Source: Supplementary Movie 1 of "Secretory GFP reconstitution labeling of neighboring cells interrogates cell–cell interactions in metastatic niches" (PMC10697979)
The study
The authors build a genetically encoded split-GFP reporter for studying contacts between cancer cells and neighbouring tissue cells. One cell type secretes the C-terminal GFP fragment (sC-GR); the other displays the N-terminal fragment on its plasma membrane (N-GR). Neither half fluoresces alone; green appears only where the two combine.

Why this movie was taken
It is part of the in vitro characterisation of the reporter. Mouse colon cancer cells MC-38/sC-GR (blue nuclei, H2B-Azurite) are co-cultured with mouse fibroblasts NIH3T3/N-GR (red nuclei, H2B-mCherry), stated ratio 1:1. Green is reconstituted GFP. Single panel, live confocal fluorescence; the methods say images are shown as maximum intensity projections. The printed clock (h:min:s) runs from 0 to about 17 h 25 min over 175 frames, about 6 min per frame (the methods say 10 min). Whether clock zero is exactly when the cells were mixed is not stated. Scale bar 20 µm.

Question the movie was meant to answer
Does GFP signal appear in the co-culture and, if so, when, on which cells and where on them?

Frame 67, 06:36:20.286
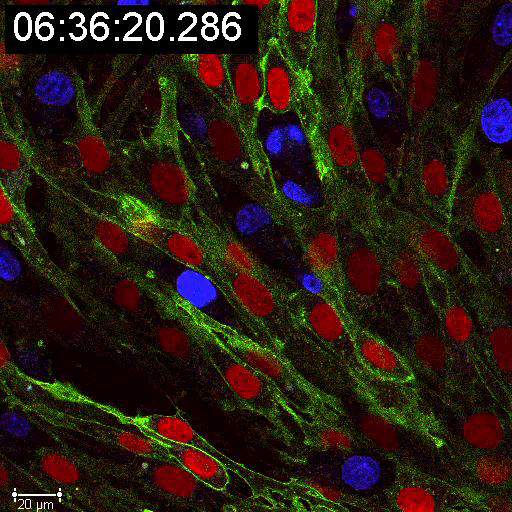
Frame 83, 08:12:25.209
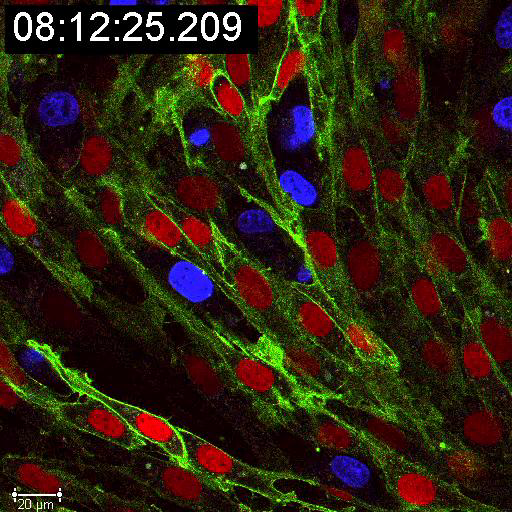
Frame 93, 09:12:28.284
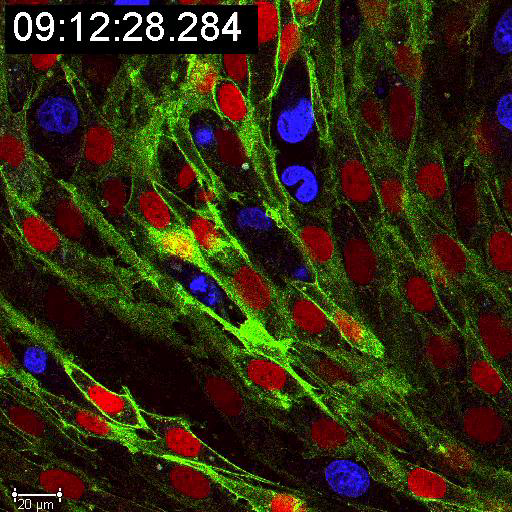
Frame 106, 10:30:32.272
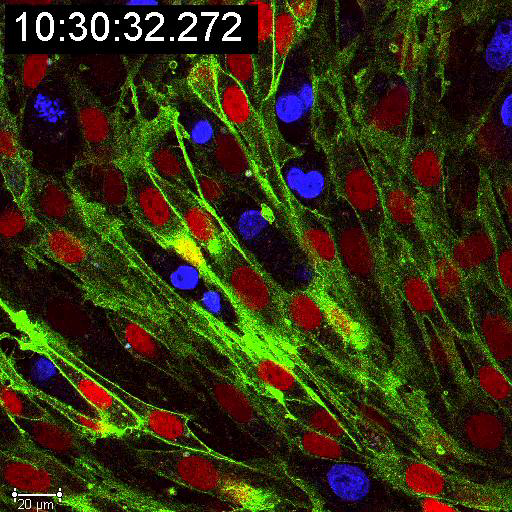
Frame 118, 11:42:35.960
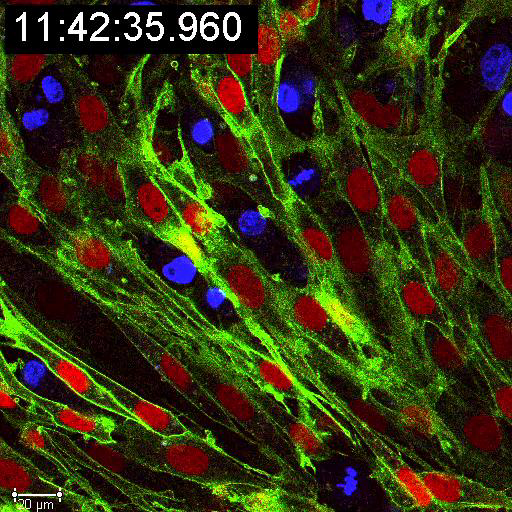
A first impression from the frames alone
A fibroblast beside a secretor for about 12 h stays almost unlabelled. The dim nucleus sits next to an H2B-Azurite nucleus throughout. The zone around it stays nearly GFP-free, gaining only weak haze late, while brighter-nucleus fibroblasts farther away become strongly outlined. If exposure alone set labelling, this cell should be among the brightest. Low surface N-GR is the simplest guess. Other options are a cancer cell that secretes little, or a cancer cell body overlying the fibroblast. In tissue, such cells would be false negatives for contact.

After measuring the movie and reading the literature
A dim-reporter fibroblast beside a cancer cell labels weakly
One fibroblast that sat against a cancer cell for about 12 hours was only weakly green early and late in the movie; the likeliest but untested reason is that it makes little of its own half of the reporter, and part of the dark area around it is probably the cancer cell itself, which never turns green.

In this co-culture, cancer cells secrete one half of GFP and fibroblasts carry the other half on their surface. A fibroblast that spends the night against a cancer cell should be among the greenest. The first reader picked out one that is not.

What decides the cause was not measured: surface receiver level, cell height and secretion by the neighbour. The movie cannot supply them.

The cell is real: one cell, in one movie. It stays in view for all 175 frames, nears a small cancer nucleus at frame 46 and is then the most cancer-adjacent of 61 tracked fibroblasts. Its nucleus is dim, near the 14th percentile. Its perinuclear GFP is low in three of five windows, reaching the 5th-6th percentile after frame 130, but equals the field median between frames 80 and 130. Frame averaging shows weak green over its body and a thin green line where it meets the cancer cell. It is weakly labelled, not unlabelled.

Some darkness probably belongs to the cancer cell. The side facing it is darker than the flanks in 12 of 12 sampled frames. With the surroundings of cancer nuclei removed, the fibroblast ranks 59th, 73rd, then 15th percentile. Bright neighbours spill into the same ring, so neither figure is clean.

Low receiver level is the best remaining guess, at about even odds. The surface fragment and red nuclear marker share one construct, and the authors intend the marker to estimate expression. Redder nuclei go with more GFP (rho 0.475, 61 tracks), and red measured before GFP appears predicts later GFP (rho 0.46, n=30); closeness to cancer does not.

Several results speak against it. The relation is absent in the last frame and in all 19 frames tested in the other two movies, where touching cells are mostly bright: 5 of 7 readings at or above the 85th percentile in one, 7 of 7 at or above the 78th in the other. Near cancer cells, weak labelling also occurs with ordinary or bright nuclei (cells 6, 57, 66), and the dim focal cell outranks most other dim cells until frame 130 but only 3 of 9 afterwards. Perhaps distance matters less here because the fragment has reached everyone; that is inference.

The passages read do not mention this cell or false negatives. Supplementary Fig. 6 does plot GFP rising with mCherry in co-culture and not in single culture, so the general rule is already visible there. What is left is one cell's history and a modest caution. A surface stain for the N-terminal fragment with a z-stack would settle it.

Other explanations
1. CANCER BODY IN THE MEASURED ZONE (about 80% contributor, 25% main cause). For: facing sector darkest relative to sides in 12 of 12 frames; masking brings the cell to average or above until f130. Against: 15th percentile after f131 even with masking. Bright neighbours inflate the ring, so neither is clean.
2. FOCUS OR CELL HEIGHT (about 25% contributor, 10% main). For: large flat nucleus, no edge-on bright outline. Against: sharp nucleus; the relation survives nuclear area and eccentricity. No z-stack, not excluded.
3. POOR SECRETOR (about 10%). For: small nucleus; output unmeasured. Against: other fibroblasts bordering it are strongly green and a thin green line lies at the interface with the focal cell; the fragment diffuses.
4. NO PHYSICAL CONTACT (about 3%). Contact is inferred from nuclear spacing, though labelling does not need contact.
5. REMOVAL OR SHIELDING of label at the contact (about 2% for this cell). No direct evidence; cells 57 and 66 would be the places to look.

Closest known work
Nearest: PMC10697979 (source, opened): Supp Fig. 6 already plots GFP rising with mCherry over the same cell pair by flow cytometry. What is left as new: one cell's position and contact history in a movie. PMC7468259 (Diffusible GRAPHIC, opened by keyword): same T2A-H2B-mCherry receiver design; the passages read give no single-cell dependence on probe level. PMC7682987 (G-baToN, opened by keyword): receiver nanobody design and affinity change label transfer, surface level measured by stain; no weakly labelled toucher followed in the passages read. PMC11261144 (brain-metastasis niche labelling, abstract only): unequal label uptake by niche cell types; different mechanism.

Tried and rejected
Distance to cancer nuclei in the main movie: null at track level (one of 14 frames significant), while a similar measurement finds it in 16 of 19 frames of Movies 2 and 3; red was not corrected for green there. A wider 20 px ring was dropped as main measure because it mixes in bright neighbours; it puts the focal cell near the middle (26th-71st percentile by window), which speaks against 'almost unlabelled'. Red-to-green bleed-through: unlikely (early mCherry predicts later GFP). 'Almost unlabelled': rejected, weak GFP is present and average for f80-130. 'Stays' low: rejected. Brighter nuclei label more: a trend here, absent in Movies 2 and 3. No membrane segmentation was possible, so all GFP values are perinuclear proxies. An earlier draft miscounted the Movie 2 readings (correct: 5 of 7).

